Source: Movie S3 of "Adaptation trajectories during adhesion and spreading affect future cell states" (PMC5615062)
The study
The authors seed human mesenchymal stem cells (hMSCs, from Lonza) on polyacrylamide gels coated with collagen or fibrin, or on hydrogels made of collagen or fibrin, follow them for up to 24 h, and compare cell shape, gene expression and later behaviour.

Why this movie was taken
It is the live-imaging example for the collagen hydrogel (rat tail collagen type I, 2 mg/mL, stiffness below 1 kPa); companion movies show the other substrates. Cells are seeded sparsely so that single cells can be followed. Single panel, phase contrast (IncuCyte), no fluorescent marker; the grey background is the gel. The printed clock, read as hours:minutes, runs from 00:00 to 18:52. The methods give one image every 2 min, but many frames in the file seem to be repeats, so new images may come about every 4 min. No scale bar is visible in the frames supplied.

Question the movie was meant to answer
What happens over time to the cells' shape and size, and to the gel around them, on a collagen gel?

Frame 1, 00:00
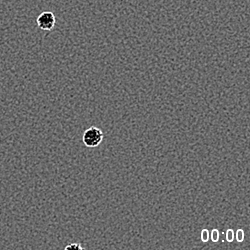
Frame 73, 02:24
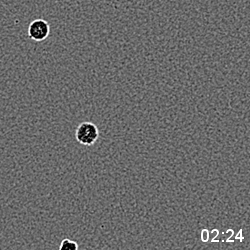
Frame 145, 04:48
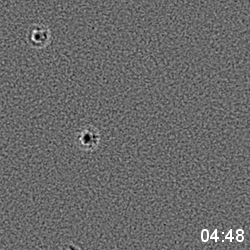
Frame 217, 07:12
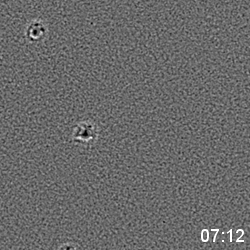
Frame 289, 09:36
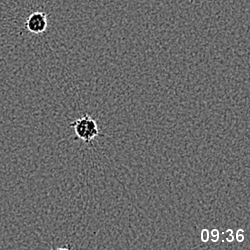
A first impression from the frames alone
A still-rounded cell pulls in the collagen for hours before any lasting protrusion or visible streak. By 02:24 the gel grain converges on the round central cell by about a third of a cell diameter, and the two whole cells come closer by about half a diameter. The flow is nearly over by 04:30. The first lasting spike is seen only from about 06:08. Spreading and long protrusions are therefore not needed for the first matrix contraction. Cortical myosin acting through small contacts beneath the cell is an inference, and thin protrusions below the rounded body would not be seen in phase contrast.

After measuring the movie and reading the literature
Round cells pull in collagen before lasting protrusions
Stem cells that still look round pull soft collagen towards themselves before they grow lasting arms (2 of 2 whole cells in this movie), and the source paper already reports this for every collagen cell it measured.

A mesenchymal stem cell on soft collagen could spread first and then pull, or pull while still round. In this movie 2 of 2 whole cells pull while round and before any lasting protrusion. What drives the pull is untested: there is no myosin block, inert-bead control or view of the gel-facing side.

The fine gel texture is a real pattern that moves with the gel. After removing stage jumps and out-of-focus frames, I tracked it in short steps. By 02:24 it has moved 8.8 px towards the central cell close by, about 0.4 cell diameter, and 5.0 px at 60-90 px; cell-free centres away from it show almost nothing in the inner ring. The upper cell draws in 4.1 px. Flow is fastest at the start and nearly over by about 04:00. The two cells approach from 122 to 115 px by 02:24 and 113 px by 04:30, a little less than claimed. The observation is confirmed.

Several measurements limit it. Brief spikes or dots appear on both cells during the fast phase, and small lasting features appear from about 02:40-03:40, before the stated 06:08. Long, lasting arms are therefore not needed for the first contraction, but small protrusions cannot be ruled out. Frames 200-245 drift slightly outward, as do cell-free centres. An inward pulse at frames 244-275 is undone soon after, so no second contraction is claimed.

In the other collagen movie, S6, texture also moves inward within the first hour, though its single cell becomes ragged by about 01:20-01:50. On polyacrylamide, 0 of 2 movies show it at 60-90 px. Fibrin S7 starts after 3-4 hours; fibrin S4 could not be read. Drift or magnification would not centre on a cell and fade with distance. Settling under weight is unlikely by estimate only.

The source paper already states the result: all cells on collagen deformed the matrix before protrusions were observed, with onset near 30 min, and the same caution about short-lived protrusions. Figure 3d plots it cell by cell and Figure 3a shows round cells deforming the gel. The supplement's legend reports stiffer gel around round cells at 3 h (image not viewed). Work on fibroblasts in collagen and hMSCs on fibrin gives the contractile background.

What is left as new is the time course in one cell: its pull ends by about four hours, against 8.5 h for the paper's beads. The finding is real and already reported, so it scores low.

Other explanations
1. Small or short-lived protrusions do the pulling. For: spikes on 2 of 2 cells early; the authors say they cannot exclude it. Against: few and tiny on the central cell in frames 1-40, when its flow is fastest. About 45%; a form of active contraction, so it overlaps the main explanation.
2. Sinking under weight. For: no inert control. Against: about 2 pN buoyant weight on a gel of hundreds of Pa is negligible (estimate, not measured). PAAm lacks the flow but is stiffer, so it is a weak control. Under 3%.
3. Elastocapillary pull, as in glioblastoma spheroids. Against: single-cell tension is small and itself myosin-driven (established knowledge). About 5% as a passive cause.
4. Drift, focus or magnification change. Against: translation removed, focus selected, field centred on cells and decaying outward. Under 2%.
5. General gel shrinkage. Against: it would not centre on cells. Under 3%.

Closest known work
Nearest: PMC5615062 (source, opened): same cells, gel and claim, with beads and many cells. What is left as new is only the time course of the flow in Movie S3.
PMC2764386 (opened, passages): fibroblasts embedded in collagen, round at first; early contraction attributed to protrusion and retraction. Differs: embedded cells, protrusion as driver.
PMC2711623 (opened, passages): hMSCs and fibroblasts on fibrin; blebbistatin or cytochalasin D releases bead displacement. Differs: spread cells.
PMC11069407 (opened, passages): collagen drawn to glioblastoma spheroids before migration; surface tension. Differs: spheroids.
PMC4791242 (not opened, abstract only): spheroid contracts collagen before invasion.

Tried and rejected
Matching over 40 frames was often too weak early (0.14-0.5 in most of frames 1-40), so short in-focus steps were summed. Innermost values in S5 (to -5.1 px) and S1 (to -2.7 px) are outward and were set aside because the cell's own spreading enters the ring. S7 inner ring is inconsistent (0.5-1.1 px against 2-4 px farther out). S4 gave mixed values (+1.4 to -2.5 px) with several merging cells. Dark-pixel spike counting misses faint spikes and counts loose particles, so crops were checked by eye. The idea, in my first draft, that pulling resumes with the spikes was dropped: a check shows the pulse reverses.

